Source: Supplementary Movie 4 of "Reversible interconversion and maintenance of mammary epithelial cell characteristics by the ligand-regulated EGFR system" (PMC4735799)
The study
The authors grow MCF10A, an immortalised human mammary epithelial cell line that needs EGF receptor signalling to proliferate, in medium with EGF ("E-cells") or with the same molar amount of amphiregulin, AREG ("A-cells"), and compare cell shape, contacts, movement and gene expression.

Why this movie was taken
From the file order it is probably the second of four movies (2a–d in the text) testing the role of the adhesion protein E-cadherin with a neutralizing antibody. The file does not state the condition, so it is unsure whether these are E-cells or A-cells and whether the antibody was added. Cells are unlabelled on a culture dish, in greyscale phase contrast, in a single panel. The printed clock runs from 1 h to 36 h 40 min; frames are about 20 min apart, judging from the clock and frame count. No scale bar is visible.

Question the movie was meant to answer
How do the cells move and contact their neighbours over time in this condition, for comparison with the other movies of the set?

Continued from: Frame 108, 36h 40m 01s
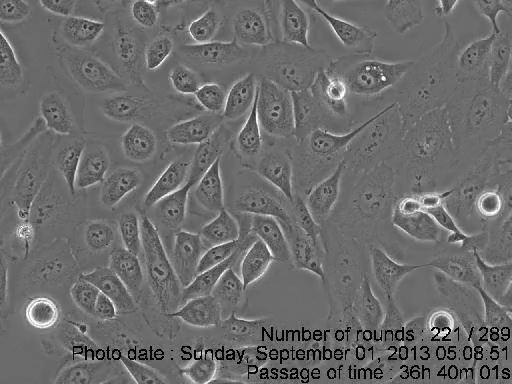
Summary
These MCF10A cells combine two programmes that depend on EGF receptor signalling: actin-driven crawling on integrin adhesions, and proliferation. At 1 h about twenty cells lie in small, loose groups. By 8–10 h 20 the smaller group has come apart and the larger has loosened into chains. The cells partly regroup by 15 h, then scatter and meet again repeatedly. Crawling cells extend ruffled lamellae and draw in long tails, probably by actomyosin contraction.

Divisions run from the start, at least five by 5 h 20, and continue throughout, with a marked burst from 33 h 40. Most daughters respread within 20–40 min, and many crawl apart, some after stretching a thin link (6 h 20–7 h 20, 24 h 20–25 h 20). Large flat cells move less; one pair kept a border from 21 h until 28 h 20–28 h 40, and both partners probably divided by 29 h 20. By 36 h 40 about ninety cells occupy the field, just over four times the start, some perhaps immigrants, in a crowded, irregular, unsealed layer.

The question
Cells crawl individually, with contacts that form readily but usually fail within an hour or so, as the separations at 7 h 20–10 h 20, 16 h 20–17 h and 23 h–23 h 20 show. Many of the contacts that break are between new sisters. Slow flat cells hold contacts longer. Crowding increases abutment from 33 h 20, yet straight borders still open at 36 h and 36 h 40.

The companion movies sharpen the comparison. Movies 3, 5 and 6 carry the same dates and clock. In Movie 5 the cells grow as smooth-edged, cohesive islands that merge into a sheet, like those of Movie 2; in Movie 3 they form chains early but later a largely continuous layer with straight borders. At similar final coverage (0.86–0.91 of the field), this movie keeps about twice the bright, thick-edged area of Movie 3 and six times that of Movie 5, partly because it has more rounded cells. It is therefore less cohesive than either. Movie 6 is denser and mixed. If the order is E-cells, E-cells with antibody, A-cells, A-cells with antibody, this fits E-cells with E-cadherin blocked, but that order is an inference, and each condition is one field. From this movie alone, weak adhesion and strong motility look alike, and daughters joined by bridges can imitate cohesion.

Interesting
Large flat, slow cells coexist with small, fast ones (22 h 20, 27 h). Two such cells apparently divided within about 20 min of each other (29 h, 29 h 20), which argues against senescence for them; polyploidy or a slower motile state remains possible. I am confident of the difference, not its cause. DNA-content imaging, a cell-cycle reporter and lineage tracking would test it.

Siblings crawl apart while linked by a strand continuous with the cleavage furrow (24 h 20–25 h), gone by 25 h 20. Whether traction helps is open: in HeLa cells, high bridge tension delays abscission (PMC9730121), whereas in fibroblasts force can drive it (PMC5823655). I am fairly sure of the sequence, but abscission and tearing look alike here. Labelled tubulin and a midbody marker, with or without myosin inhibition, would separate them.

Some daughters stay round, perched on a sister or neighbour (8 h 40–10 h 20, 27 h 20–28 h 20, and from 34 h to the end). The last has about two-thirds the area of its mother, as expected after halving in volume, yet has not spread after 2 h 40. It could be slow to re-adhere, dying, or starting to be engulfed, since mitotic rounding can lead to entosis in other human epithelial cells (PMC5505699). I am fairly confident it is a daughter, not of its fate. Membrane labels, a death dye and ROCK inhibition would test this. Separately, one flat cell held two floating bodies that became granular and remained through its own division (17 h 20–18 h 20); lysosome and death markers would show whether it digests them.

